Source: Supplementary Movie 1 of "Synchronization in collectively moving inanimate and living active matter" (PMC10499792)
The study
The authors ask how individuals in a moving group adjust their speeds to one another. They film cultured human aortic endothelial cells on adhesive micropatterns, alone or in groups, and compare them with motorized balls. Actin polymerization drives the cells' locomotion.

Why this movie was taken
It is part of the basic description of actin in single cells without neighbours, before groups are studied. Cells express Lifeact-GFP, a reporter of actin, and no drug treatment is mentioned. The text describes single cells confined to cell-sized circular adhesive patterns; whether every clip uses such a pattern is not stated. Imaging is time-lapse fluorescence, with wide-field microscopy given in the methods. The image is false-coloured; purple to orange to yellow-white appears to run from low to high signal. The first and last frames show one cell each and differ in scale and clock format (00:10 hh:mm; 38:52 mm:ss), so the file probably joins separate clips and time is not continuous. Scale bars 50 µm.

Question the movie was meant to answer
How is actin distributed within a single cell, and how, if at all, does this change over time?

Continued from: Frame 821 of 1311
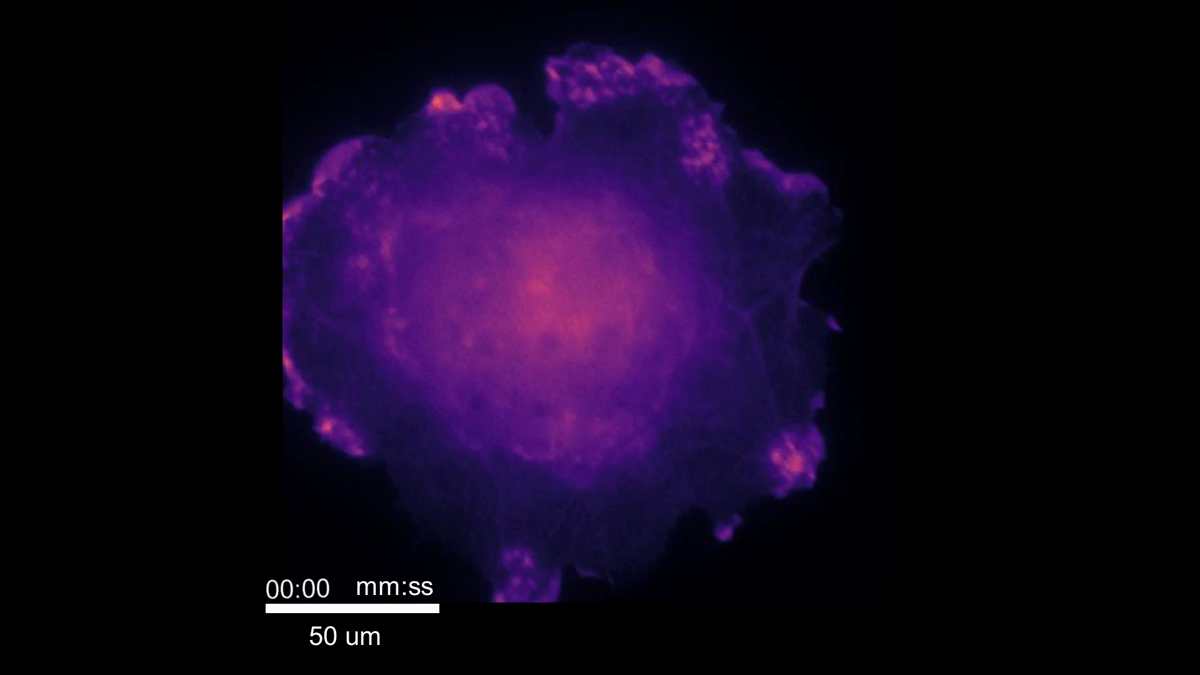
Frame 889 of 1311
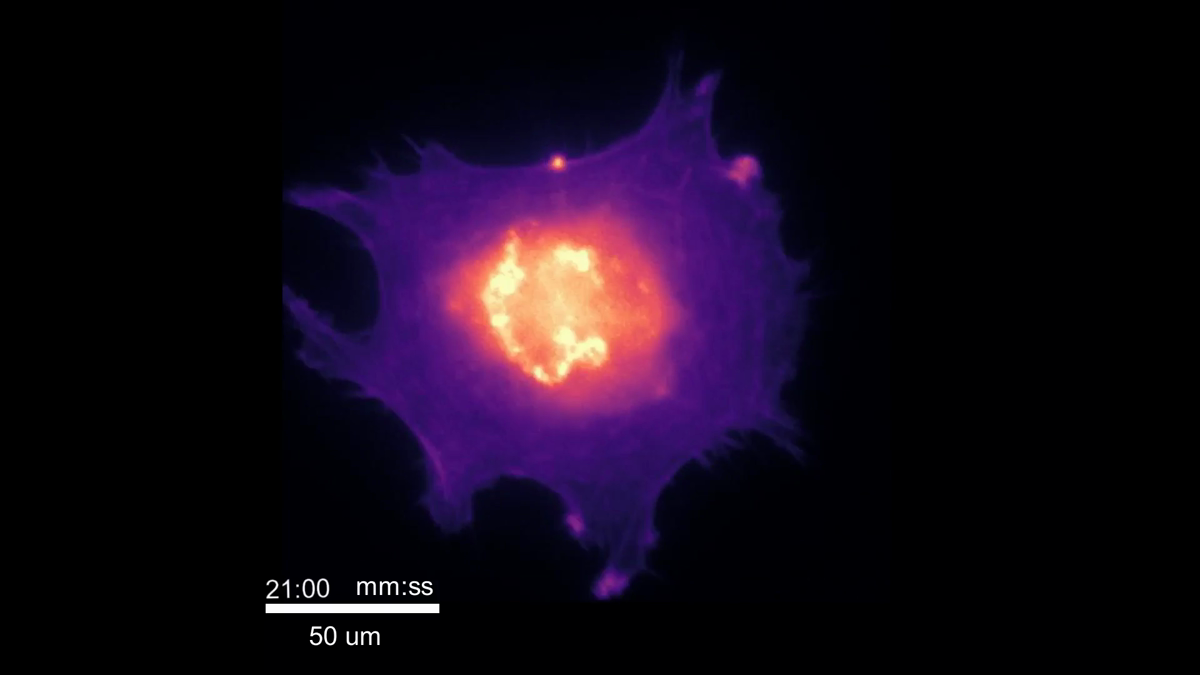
The cell winds its central actin into a rotating spiral wave, the self-renewing form expected of an excitable system. A faint curved segment at 04:00 becomes a small hook by 07:00 and a coil about 50 µm across by 11:00. Its inner tip keeps curling over the core while the arm stays joined to it: the hook of 07:00 recurs at 13:00 and the closed coil of 11:00 recurs at 17:00, so one turn takes about 6 minutes and the core completes nearly two. Each turn leaves an outer arm that spreads at roughly 4-5 µm/min, far faster than the first cell's waves. Fresh assembly probably leads each arm, with temporary inhibition behind, so their slow pace is not universal. Wide-field imaging cannot tell whether the arms lie on the basal or upper surface.

Meanwhile most marginal lobes lose dense actin and the edge draws in, by about 30 µm at the top, leaving concave bays between anchored tips, probably through contraction. From 18:00 the core brightens and clumps, and by 21:00 the coil is a bright, broken ring and the outer arm is gone. Cell-body thickening could explain the diffuse rise, but not the sharp segments.

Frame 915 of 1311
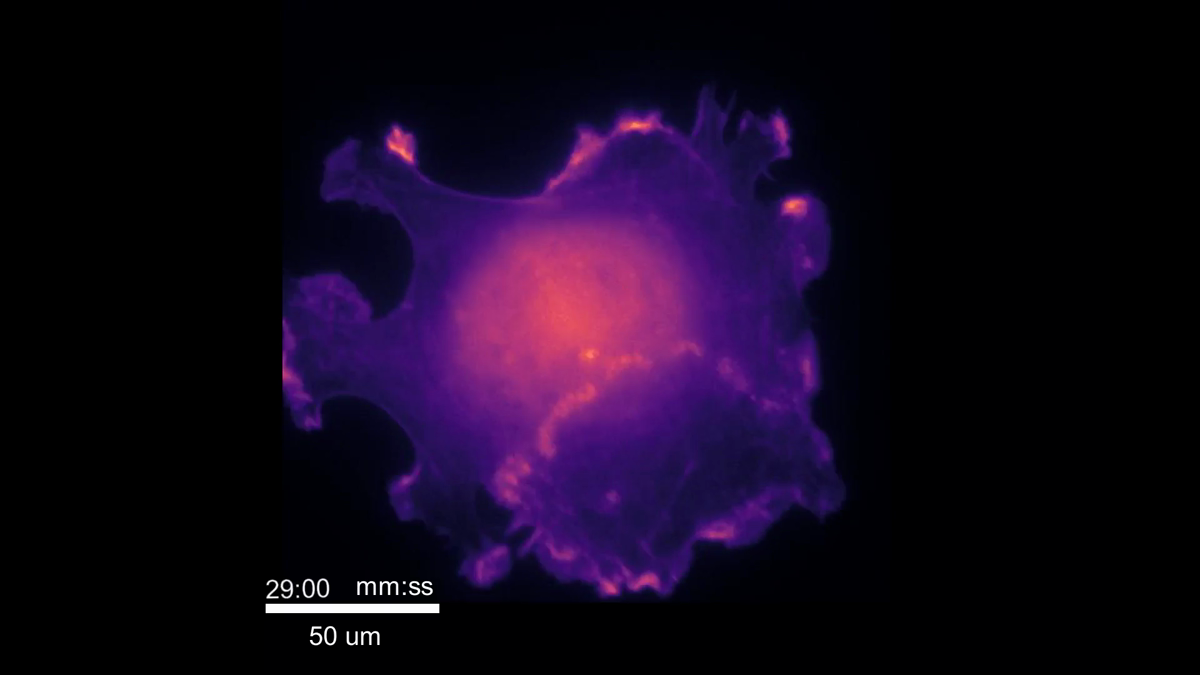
The cell loses its central spiral and launches a new actin wave from the margin, so this spiral did not sustain itself as I expected. The coil merges into a compact bright mass by 24:00, which then fades and broadens as the edge re-extends. That course fits a cell body thickening under contraction and then flattening, although loss of dense actin probably contributes.

Meanwhile, a small ring of actin beside the lower margin at 24:00 expands on all sides. Its inner limb opens into an arc and sweeps inward at roughly 5 µm/min; by 29:00 it runs beneath or above the cell body. Its outer limb reaches the lower margin by about 27:00, and the bays there fill within a few minutes behind an actin-rich, advancing rim, so this wave coincides with protrusion. The hollow, actin-poor interior fits assembly at the front with disassembly and temporary inhibition behind; simple inward flow of filaments would not readily make the ring expand outward too.

Elsewhere, actin-rimmed lobes appear around much of the edge away from the ring, and the upper margin advances roughly 15 µm. Renewed assembly probably now outweighs contraction there, although smooth concave bays persist on the left flank.

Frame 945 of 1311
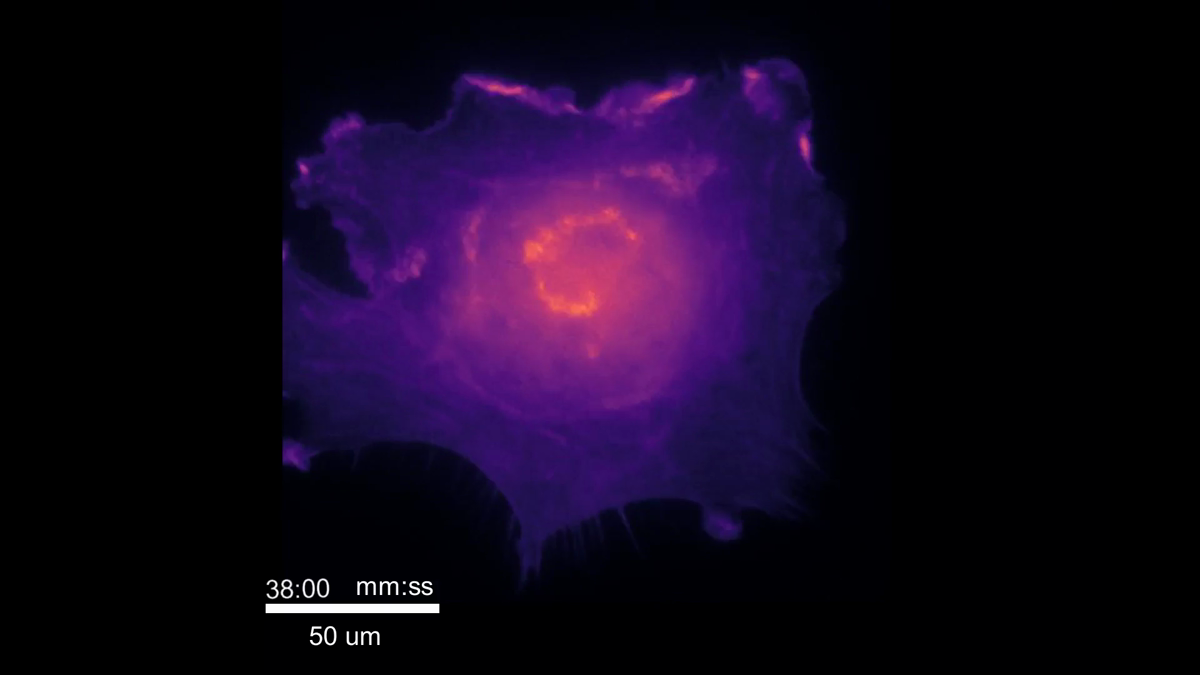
The cell regenerates central spiral-like waves, so I was too quick to call the spiral lost: the centre had kept its capacity to fire. When the inward-travelling front reaches the cell body at 30:00, its middle curls into a small loop, which opens around an actin-poor hole by 33:00. That loop breaks up and spreads outward, and at 36:00 a fresh cluster inside it starts another turn, a C-shaped arc about 30 µm across by 38:00. A roughly 5-minute recurrence fits recovery from temporary inhibition, but with so few time points, rotation of a free end and repeated firing from the centre look alike.

Meanwhile, protrusion switches sides. Actin-rimmed lobes fill the upper bay, advancing about 30 µm before the outer arc arrives, so that front did not trigger them. The lower margin loses its actin rim by about 34:00, then pulls in at least 20 µm, leaving retraction fibres across concave bays, as expected when contraction outweighs assembly.

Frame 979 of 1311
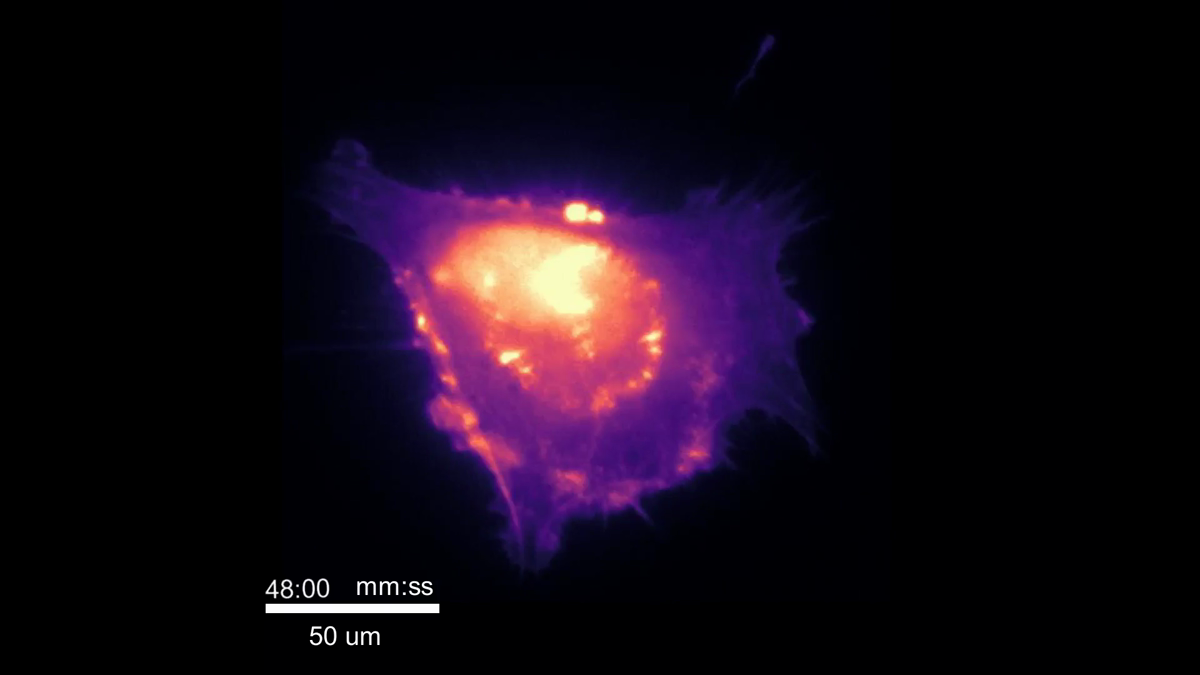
The cell again runs a true rotating spiral of actin, which settles my doubt about whether the recent arcs were a turning free end or repeated firing at the centre. The arm stays continuous while its inner tip curls over the core, passes down the far side and returns by 46:00 to its position at 40:00. Its period of about 6 minutes and its sense of rotation match the first spiral, so both probably reflect the cell's own recovery time. The outer arm spreads at roughly 4 µm/min, probably by assembly ahead and inhibition behind, with the tip re-entering recovered cytoplasm. In fibroblasts, spiralling circular dorsal ruffles turn once in 5-10 minutes (PMC4289068), so a wave on the upper surface remains possible.

The upper edge then begins retracting between 44:00 and 46:00, while the spiral is still intact. By 48:00 it has drawn in about 35 µm overall and the left flank has collapsed inward, leaving spikes and a detached-looking strand. Strong actomyosin contraction or adhesion loss is likely, and light damage is possible. The much brighter centre probably combines a piled-up cell body with condensed actin. Broken arcs of bright clumps remain, but glare hides whether the core still turns.

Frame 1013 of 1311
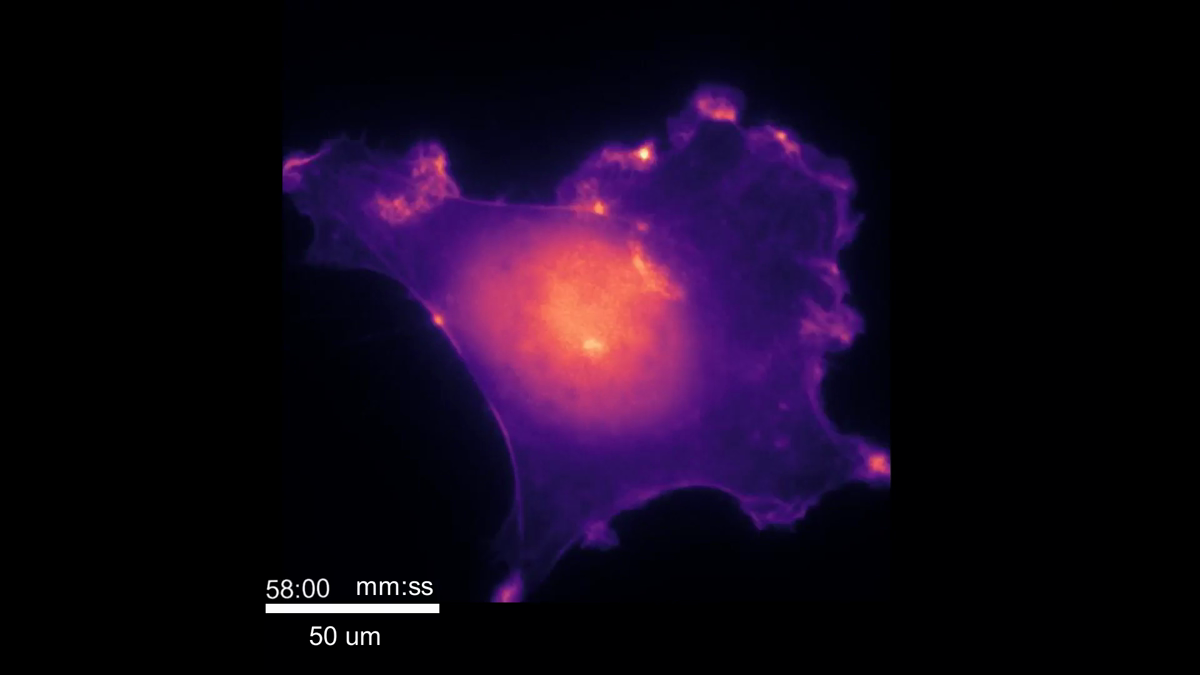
The cell recovers from its contraction and restarts actin waves, so the collapse was reversible rather than fatal damage. The central clumps join a compact bright mass by 50:00, then the spiral disappears. The mass dims and broadens as the cell spreads, probably because the piled-up body flattens, although actin disassembly may contribute.

Actin-rimmed lobes push out mainly at the corners and right side, and the upper right margin advances about 30 µm. The left flank and lower bays instead become smooth, concave edges between anchored tips, as expected under tension with little protrusion.

By 55:00, patches and a small open ring of actin appear inside the right lobe. They form arcs that reach the cell body by 58:00 at roughly 5-7 µm/min, while a small central spot brightens, perhaps a new firing site. Spreading came first, so these arcs did not start it. The strand I called detached-looking reels in toward the margin, so it was probably a still-tethered retraction fibre.

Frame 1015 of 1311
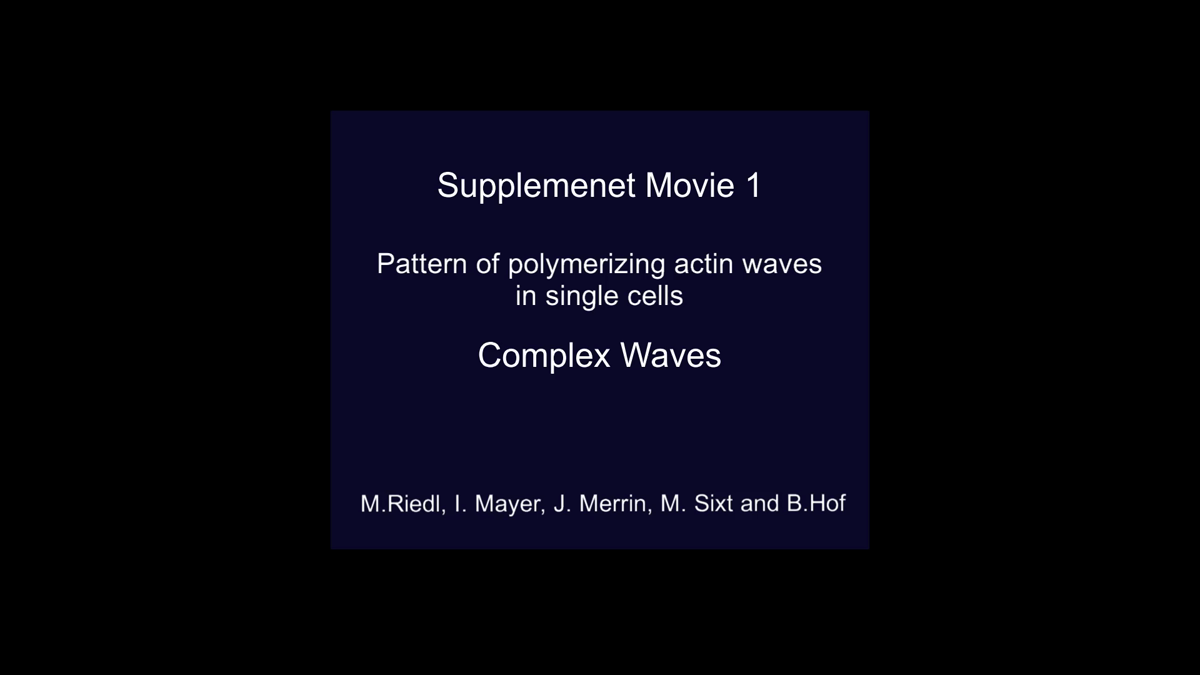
The second cell's record ends at 58:00 with its actin still active: an arc lies at the edge of the cell body, a small spot shines at the centre, and dense actin persists in several marginal lobes. Whether that spot would have wound into another spiral is therefore unknown. Across the clip, the spiral was one recurring state of this cell, interrupted by contraction and re-spreading, rather than a permanent pattern.

A title card now introduces a new clip, "Complex Waves", so nothing after it continues this cell's timeline. The name is the authors' label, not evidence of mechanism. In other excitable systems, complex patterns arise when several sources fire or fronts break against territory that has not recovered. If that applies here, colliding fronts should extinguish each other rather than pass through, and new fronts should start from changing sites. Fronts that crossed unchanged would argue against simple inhibition behind each wave, unless they lay on different cell surfaces.

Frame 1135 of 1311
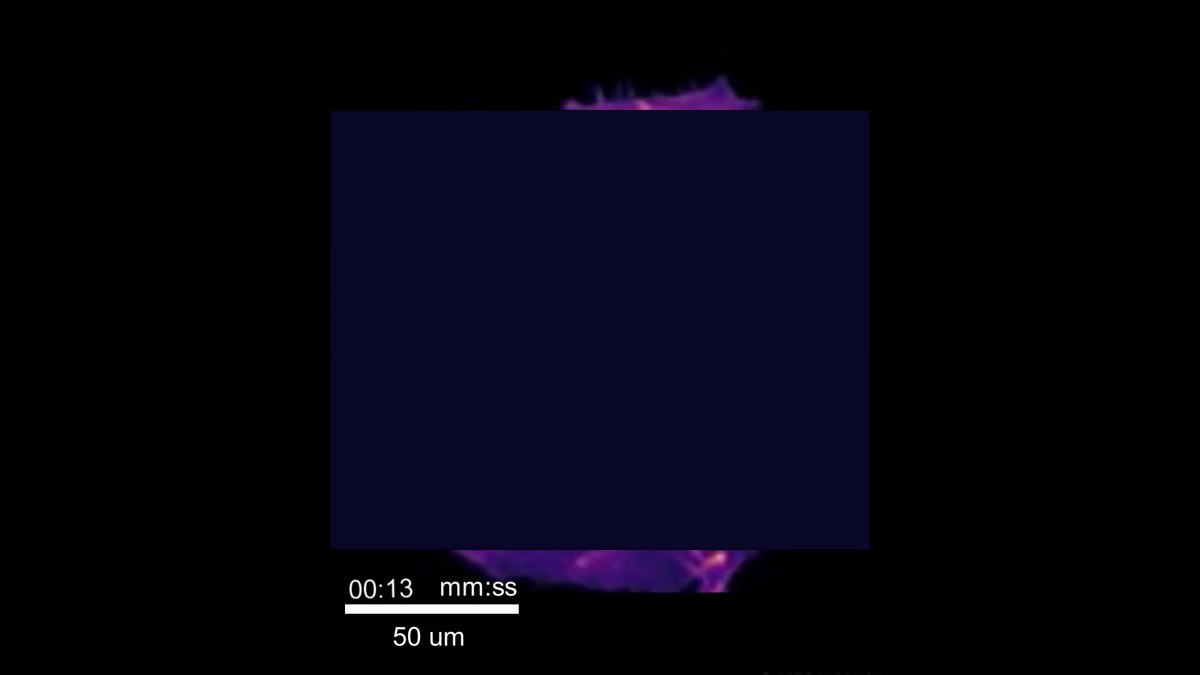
This third clip opens on a cell that again spreads its actin unevenly along its margin, but the title panel still hides almost all of its interior, so neither waves nor their collisions can be judged yet. Only the upper and lower edges show. They are about 150 µm apart, with the lower one cropped, so this cell is similar in size to the spiral-wave cell; whether it is the same cell is unknown.

The upper margin is slightly concave, with fine spikes and a pointed corner, probably filopodia or retraction fibres on an edge under tension. Most of the lower margin has little actin, apart from a small faint patch and, at one corner, a dense cluster with strands radiating from it. That cluster could be an adhesion site gathering contractile bundles, or a local burst of assembly; whether it stays put or travels would help separate these.

The clock reads only 13 seconds. At the spiral's 4 µm/min, a front would have moved less than 1 µm.

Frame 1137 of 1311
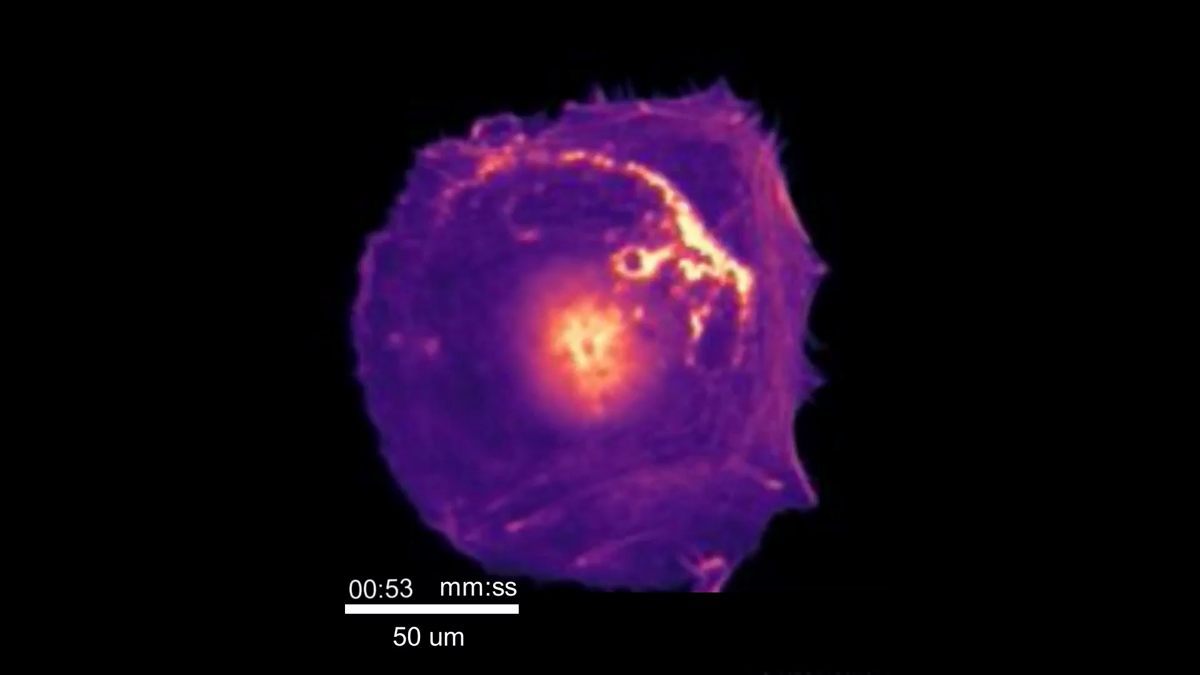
The cell concentrates dense actin in a branched interior front rather than at its margin, consistent with several excitable sources or broken wavefronts. Now that the title panel is gone, a beaded arc over 100 µm long is visible curving around one side of the cell body. It joins a hollow ring about 10 µm wide, and its far end pairs with an inner strand around an actin-poor pocket. The ring could be a new wave opening from a point or actin around a vesicle, and the junctions could be colliding fronts or branches. With the interior visible at only one time, neither direction nor speed can be read.

Outside the arc, parallel bundles line a scalloped, spiky flank, probably under tension, while the opposite edge is rounded with little dense actin. The faint lower patch I noted is the end of a curved bundle, so it is more likely an adhesion-anchored stress fibre. The corner cluster stays put, but 40 seconds is too short to exclude slow travel.

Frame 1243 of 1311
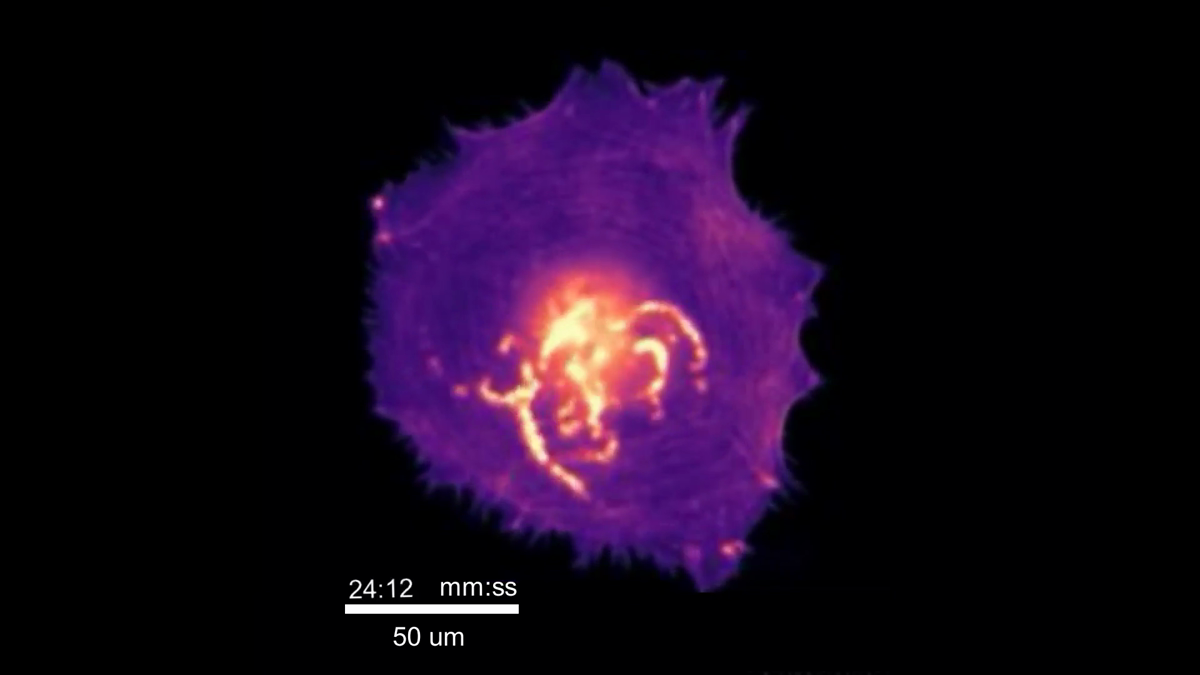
The cell now runs several actin waves at once, two sets of which sweep around the cell body in opposite senses. The first long arc breaks up by 04:53 as actin appears at the adjoining upper margin, fitting outward travel, and that margin advances about 10 µm. Broken arcs between the centre and the upper right flank then separate: one group moves to the left flank, the other swings through the lower right and beneath the cell body, both at roughly 2-3 µm/min. Fresh loops and nested arcs keep forming beside the body, probably from free wave ends curling into recovered cytoplasm.

By 24:12 the left group is largely gone and a Y-shaped junction lies where the two sets approach. This could be a collision, but only the next minutes can show whether the fronts extinguish each other.

The lower bundles fade as waves pass, perhaps through filament remodelling. The upper right flank pulls into a concave bay, and the lower left edge draws in, leaving spikes. The corner cluster shifts only a few micrometres, favouring an adhesion-associated site.

